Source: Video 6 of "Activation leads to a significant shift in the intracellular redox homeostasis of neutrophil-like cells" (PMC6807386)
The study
The authors express the redox sensor roGFP2 in the cytoplasm of the human myeloid line PLB-985, differentiated into neutrophil-like cells, and follow the sensor when the cells are stimulated with PMA or bacteria.

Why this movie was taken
It is one of eight single-cell movies from one field; this one follows cell 5. Cells were mixed with antibody-opsonized E. coli expressing mCherry (about 100 per cell) and imaged live on a confocal microscope. roGFP2 is excited at 405 and 488 nm; a higher 405/488 ratio means a more oxidized sensor. An opening card shows the field in green with eight outlined cells (cell 5 in blue) and a plot of ratio against time. The closing card shows two ratiometric images, at 19.5 and 31.71 min, in false colour (normalized ratio, blue low to red high, 0.1 to 1.0). Scale bar 5 µm. The printed interval is 19.5 to 31.71 min. The layout between these cards, and whether the mCherry channel is shown, is unsure.

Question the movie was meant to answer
Does the sensor's ratio in this individual cell change during incubation with bacteria, and if so when and how fast?

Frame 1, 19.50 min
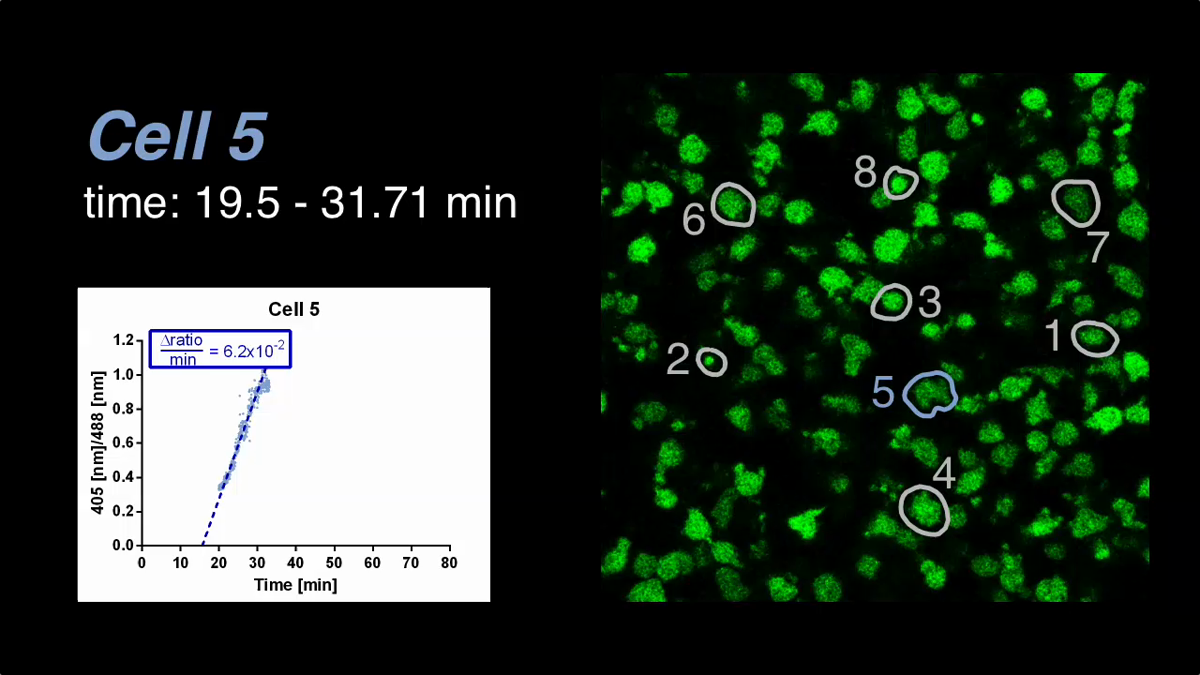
These are neutrophil-like PLB-985 cells, built to bind antibody-coated bacteria, engulf them and attack them with oxidants. In neutrophils generally, Fc receptors that engage IgG-coated prey drive actin-based uptake and assembly of the NADPH oxidase NOX2, which makes superoxide on the phagosome side of the membrane. Superoxide becomes H2O2, and myeloperoxidase can turn that into HOCl. Here roGFP2 sits in the cytoplasm, so it tests whether oxidation reaches the host cell itself. Its two cysteines form a disulfide when oxidized, raising the 405/488 ratio, while glutathione and glutaredoxin normally keep them reduced.

At 19.5 min cell 5 is probably still largely reduced: the plot, which summarizes the whole recording, starts near 0.33. It then climbs to about 0.9–0.95 by 32 min, at 0.062 per minute, flattening at the end, so oxidation outpaces reduction within about ten minutes. The fitted line's zero crossing near 16 min is an extrapolation, not an observed onset.

The overview field carries no time stamp, and its arrangement of cells belongs to about 30.5 min, not 19.5 min. Cell 5's indented outline and dim fluorescence there therefore say nothing about its starting state, and a single channel cannot give a ratio. Bacteria are not shown here, so contact or uptake, and NOX2 as the oxidant source, remain inferences.

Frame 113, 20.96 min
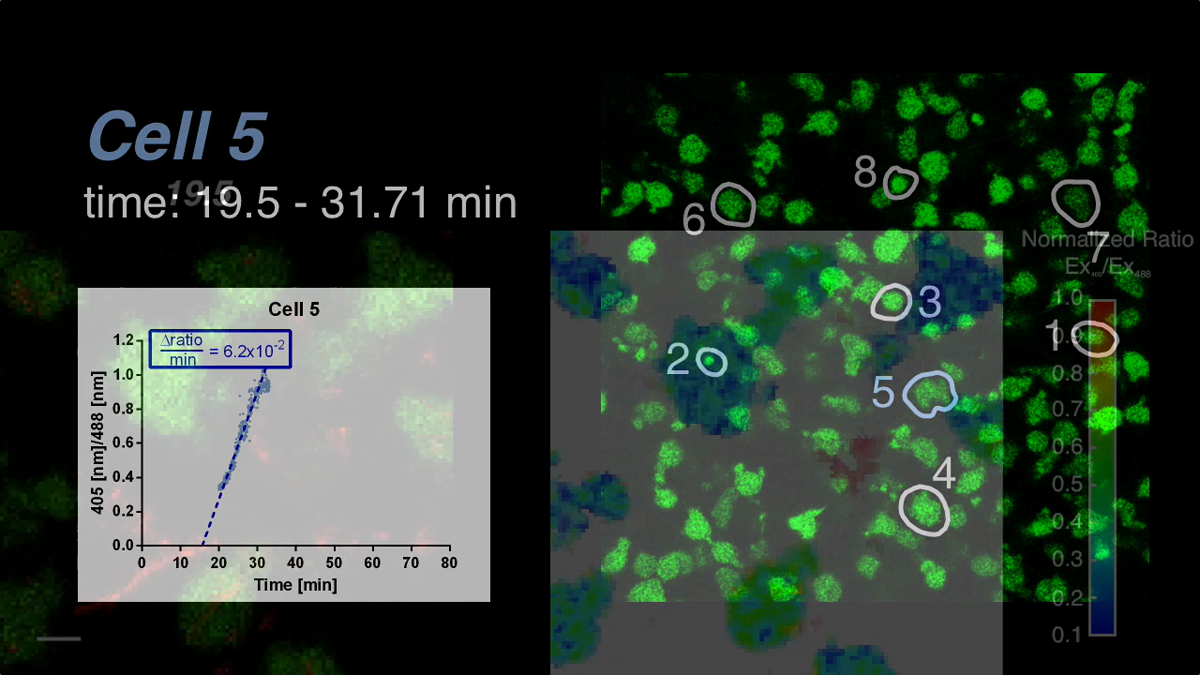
Little biological time has passed: the frame's fading-in clock still reads 19.5 min, so this is the starting state rather than a response at 20.96 min. Most cells hold their cytoplasmic roGFP2 largely reduced, with normalized ratios of roughly 0.2–0.4 once the darkening of the overlapping images is allowed for. One cell is higher, near 0.4–0.6. Glutathione and glutaredoxin are probably keeping pace with any oxidant reaching most of these cytosols. One small patch already sits near the top of the scale, but its signal is so faint that the ratio there is unreliable. Cells sharing the same medium therefore do not oxidize in step, which suggests cell-by-cell triggering.

The mCherry channel is now visible. *E. coli* lie scattered between the cells and close to some, including an elongated filament or chain near one cell. Proximity in a single plane does not establish binding or uptake, and cell 5 cannot yet be picked out confidently through the overlapping images.

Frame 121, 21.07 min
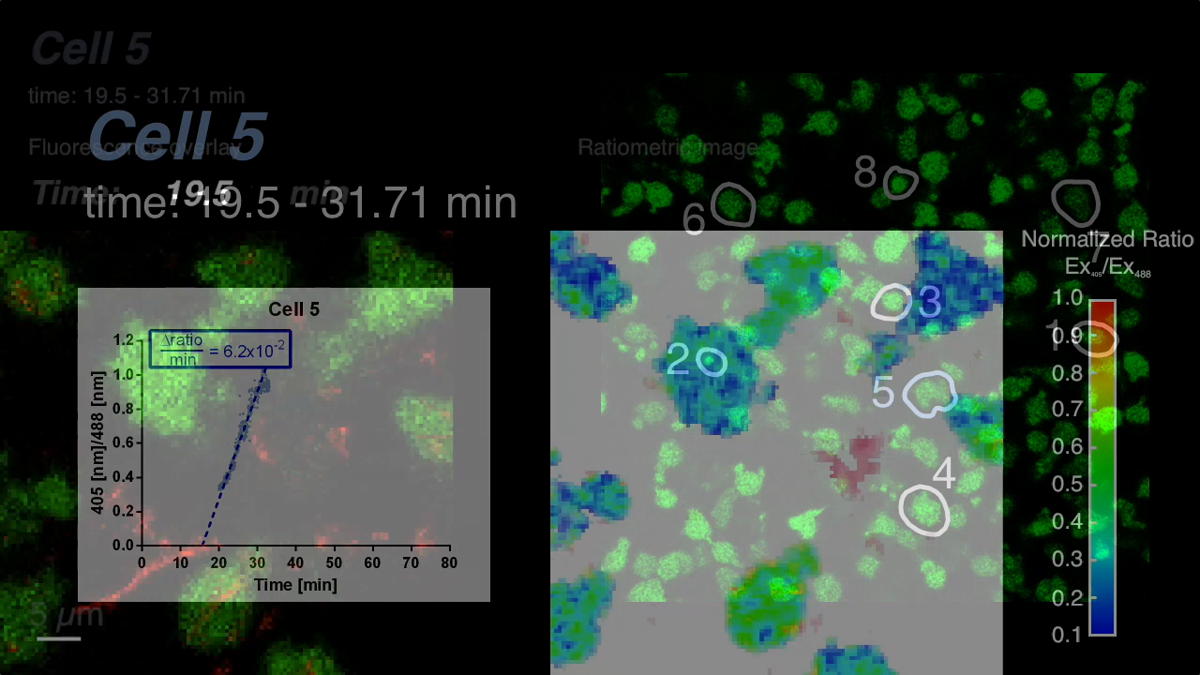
The cells are still in their 19.5 min starting state, since the clock has not advanced. The ratio image is simply clearer now, so it refines the baseline rather than showing a response. Most cytosols remain largely reduced, at about 0.2–0.4, but one cell reaches roughly 0.4–0.6. In the fluorescence overlay this same cell lies beside the elongated mCherry-positive filament, with a streak of mCherry signal overlapping its body. Contact with, or uptake of, opsonized bacteria could have activated NOX2 there earlier than in its neighbours, but one overlap in a single plane cannot show engulfment or cause.

No roGFP2-bright cell matches the near-maximal patch, and the signal there is barely above background in both channels. It could be debris or a cell that hardly expresses roGFP2, whose autofluorescence would give a falsely high ratio, so it should not be read as a strongly oxidized cytosol. The overview's cell numbers do not label these enlarged cells, so cell 5 remains unassigned.

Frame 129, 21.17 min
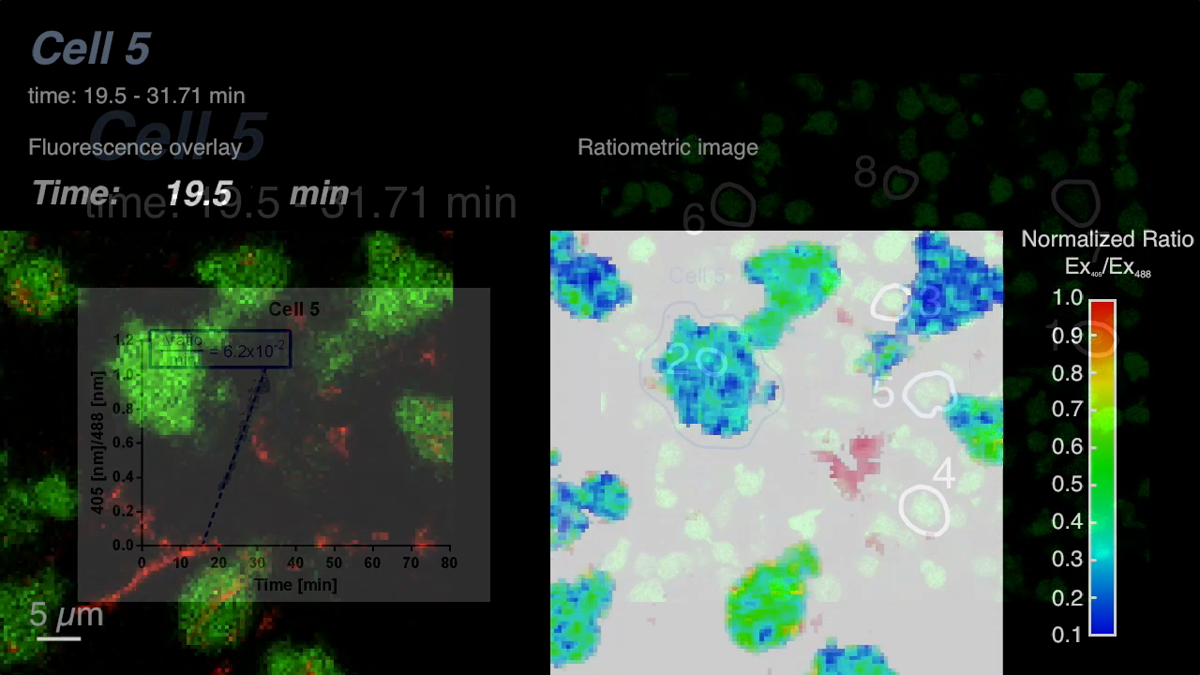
Cell 5 still holds its cytosol mostly reduced. Its outline, now appearing on the ratio image, identifies it as the large cell left of centre, with roGFP2 at roughly 0.2–0.35, which fits the plot's starting value near 0.33. The clock remains at 19.5 min, so this is its starting state. Glutathione and glutaredoxin probably still offset most of the oxidant reaching the sensor. No clear mCherry signal lies within its roGFP2-bright body, although bacteria sit a short distance away, beyond a fringe of dim roGFP2 that may be thin, spread cytoplasm. Binding or uptake out of this plane cannot be excluded.

The cell beside the filament is the most oxidized of the well-labelled cells, at about 0.4–0.6. A cell to the right of cell 5 is uneven, at about 0.3–0.5, and has a little mCherry signal overlapping it. Both fit local, prey-triggered NOX2 activity, but cell 5's adjoining neighbour reads about 0.35–0.45 without obvious bacteria, so the link remains tentative.

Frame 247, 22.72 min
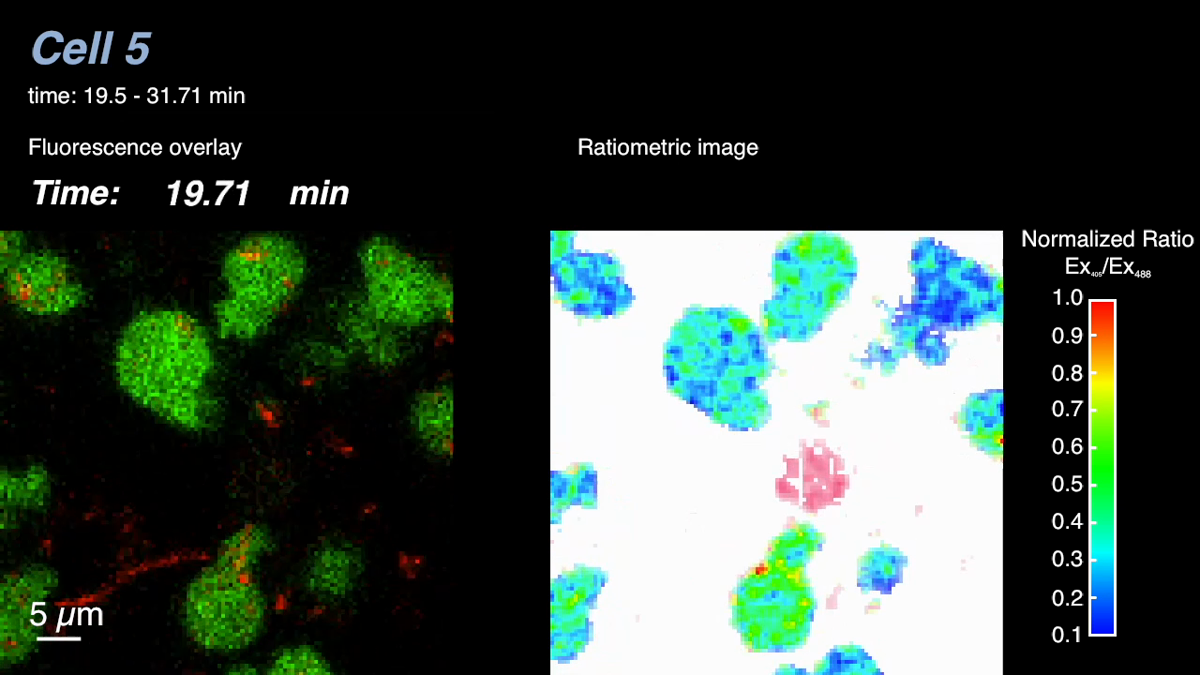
Cell 5 remains largely reduced at 19.71 min while remodelling its cytoplasm: its ragged body is now smoother, with a broad lobe extending toward the bacteria below it. Its roGFP2 reads about 0.2–0.4. At the plotted rate, 13 s should add only about 0.01, too little to distinguish from pixel noise. Actin-driven crawling could produce this reshaping, but a new small cell and coordinated outline changes suggest a focal shift contributes. An mCherry spot now overlaps cell 5's upper edge, first visible at about 19.6 min, possibly early bacterial contact.

The cell beside the filament stays more oxidized, at about 0.4–0.6, with mCherry along its extended neck. A tiny near-maximal spot lies where the filament meets its edge, fitting local NOX2 activity but also weak edge signal.

The near-maximal patch is now rounded and cell-sized, about 47 µm² in section, with signal only slightly above background in both channels. It is probably a cell that hardly expresses roGFP2, so its ratio may reflect autofluorescence rather than oxidation.

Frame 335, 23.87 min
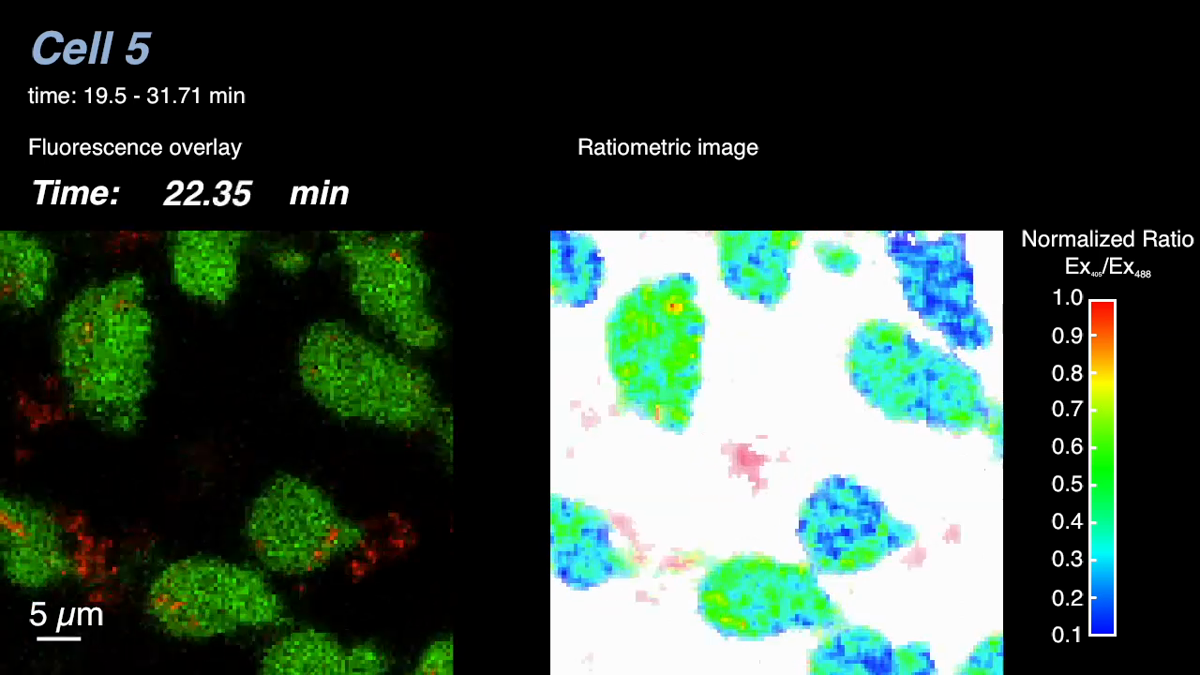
Cell 5's cytosol is now becoming oxidized: its mean roGFP2 ratio rises from about 0.32 to 0.40 by 20.6 min and 0.5 by 22.35 min, close to the plotted slope but in uneven steps. Oxidant input has probably begun to outpace glutathione-dependent reduction. The cell also moves about 7 µm and repeatedly reshapes, so motility explains much of its remodelling.

An mCherry spot has overlapped its upper edge since about 19.6 min. From about 20.4 min two or three spots lie up to 3 µm inside its outline and travel with it, and a bacterial clump sits against its flank from about 20.9 min. Spots that stay with a moving cell fit binding or uptake, though engulfment is unproven in one plane. They join the body as the ratio begins to climb, so contact followed by NOX2 activity is plausible, but the timing is too close to show cause.

An upper neighbour stays at 0.2–0.25, arguing against a shared imaging change. Two cells at about 0.3 have mCherry overlap, so apparent contact alone does not promptly oxidize a cell.

The faint near-maximal body is not fixed: it shifts about 12 µm by 21.8 min, which fits a crawling, barely labelled cell better than debris.

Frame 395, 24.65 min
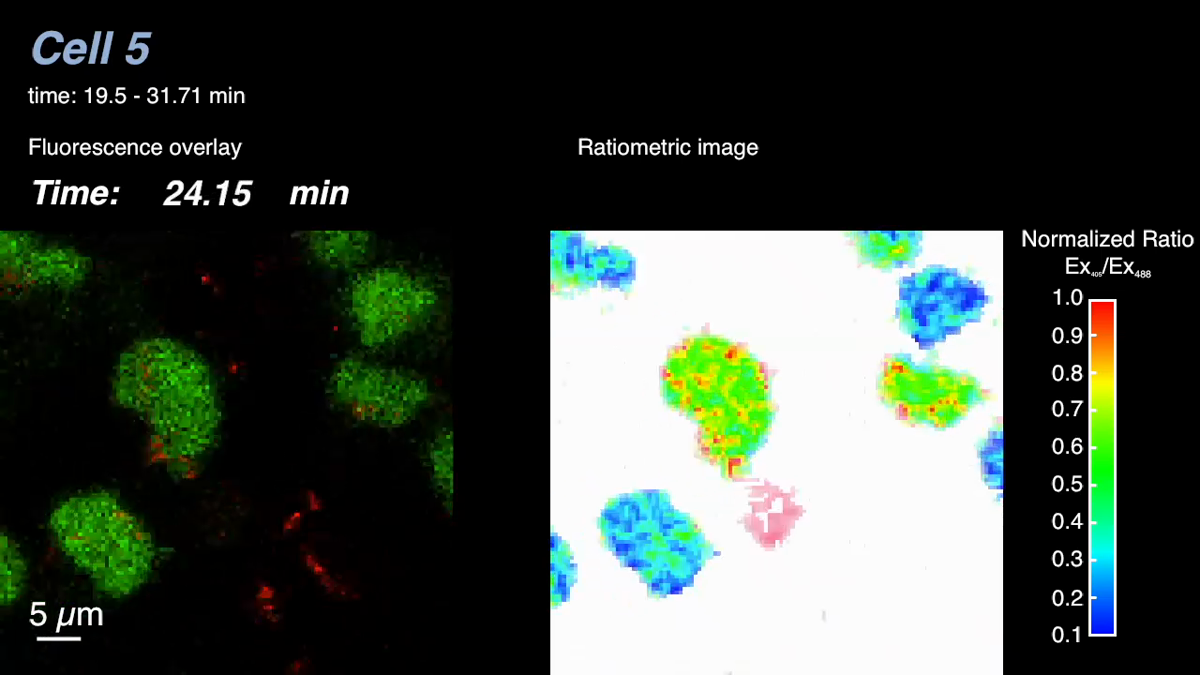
Cell 5's cytosol continues to oxidize, now faster. Its mean roGFP2 ratio climbs from about 0.52 to 0.68 by 24.15 min, reaching about 0.12 per minute after 22.7 min, roughly twice the plot's average slope, so oxidant input increasingly exceeds glutathione-dependent reduction. The cell first rounds up, its section shrinking from about 115 to 77 µm², then from about 23.5 min moves some 10 µm in 40 s and elongates. The two cells to its right hold their places, so this is crawling rather than drift, and its actin machinery still works.

mCherry-positive bacteria gather at its lower edge from about 23.2 min. They remain at its trailing end as it moves, which favours adhesion or uptake over chance overlap. The ratio reaches about 0.8–0.9 near them, perhaps from local NOX2 output, though thin edges give unreliable ratios. The rise began earlier, so these bacteria may sustain or speed it rather than start it.

The cell to the right, also overlapping mCherry, rises from about 0.4 to 0.65, although its visible section halves at the same time. Its upper neighbour stays near 0.2–0.25, so each cell probably responds to its own trigger.

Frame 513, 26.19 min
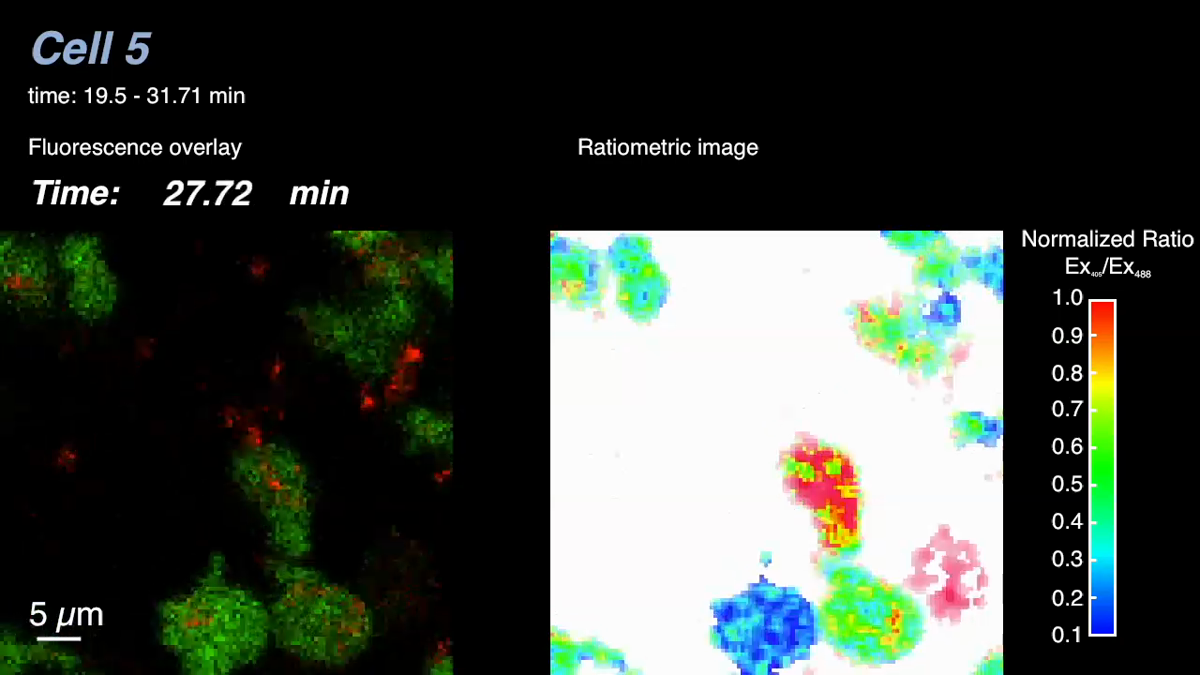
Cell 5's cytosol approaches the oxidized end of the scale in two steps. Its mean roGFP2 ratio reaches about 0.72 at 24.5 min, then stalls at 0.68–0.70 until about 25.6 min. It climbs again at about 0.145 per minute, to 0.75 at 25.89 and 0.85 at 26.49 min, and then slows, reaching about 0.9 at 27.72 min. During the stall, reduction may briefly have matched oxidant input, or a different slice of the cell was imaged; the renewed climb suggests a fresh rise in oxidant supply. The final slowing need not mean that production has eased, since nearly half of the cell then sits at the top of the scale.

The cell's overlay signal falls by about a third while a reduced neighbour's does not, which fits oxidized roGFP2's weaker 488-nm excitation. Its section also halves after 26.5 min, so thickness or focus may contribute.

Cell 5 still relocates about 15 µm between 26.5 and 27.7 min, so strong oxidation has not visibly paralyzed it. A bacterial cluster lies against its flank from about 27.0 min and trails behind it at 27.72 min, with a bright mCherry streak over the body. Uptake is plausible but unproven.

One cell just below stays near 0.2, and the neighbour touching cell 5's tail reads about 0.5–0.7, so the strongest oxidation remains confined to cell 5.

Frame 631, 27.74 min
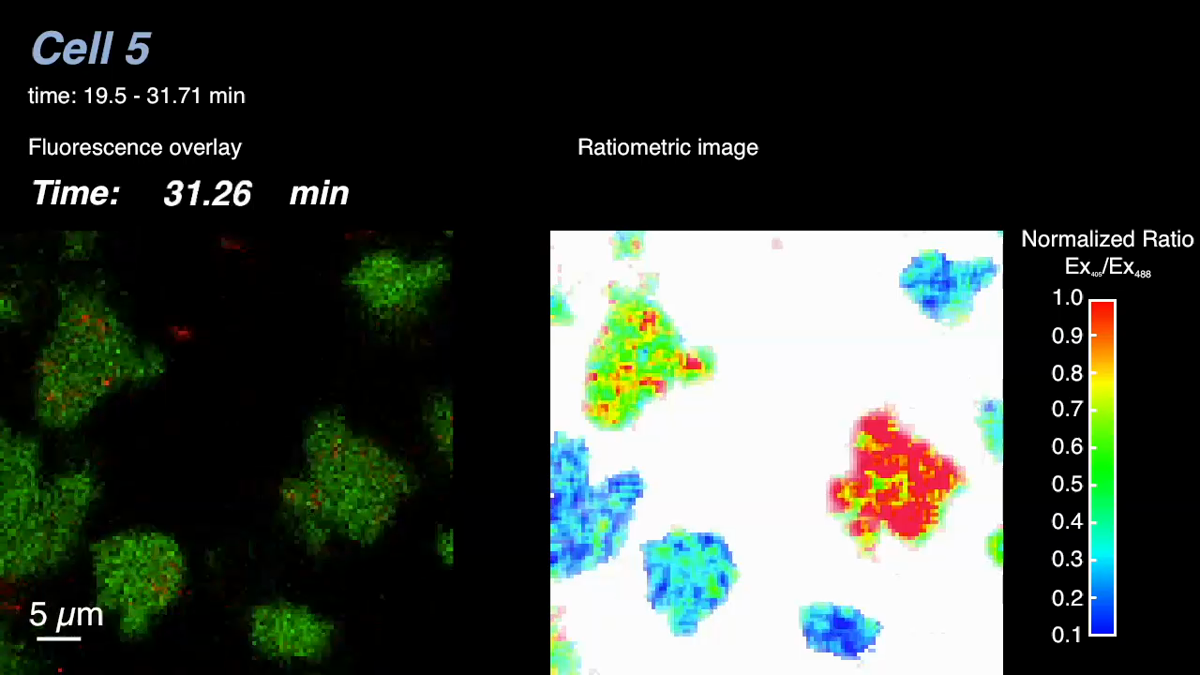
Cell 5 has reached a near-plateau of strong oxidation. From 27.72 to 31.26 min its mean roGFP2 ratio creeps from about 0.90 to 0.94, with most of the body at 0.85–1.0, so glutathione-dependent reduction shows no visible recovery. With over half of the body at the top of the scale, continued oxidant production cannot be told from slow reduction.

The cell is still motile: its section shrinks to about 32 µm² at 28.5 min, rounds up, then spreads to about 100 µm² with short lobes by 31.26 min. An mCherry-positive cluster stays against its edge and lines it at 29.52 min, supporting adhesion. Only smaller spots overlap the body afterwards, which could mean uptake, detachment, bleaching of mCherry by oxidants, or loss of focus. The overlay signal recovers only about a tenth as the cell spreads, so most of its earlier dimming is probably the oxidized sensor's weaker 488-nm excitation.

A second cell, overlapping mCherry spots, edges up from about 0.58 at 29.6 min to 0.70 by 31 min, behind cell 5. Several other cells remain near 0.2–0.3, again favouring cell-by-cell triggering.

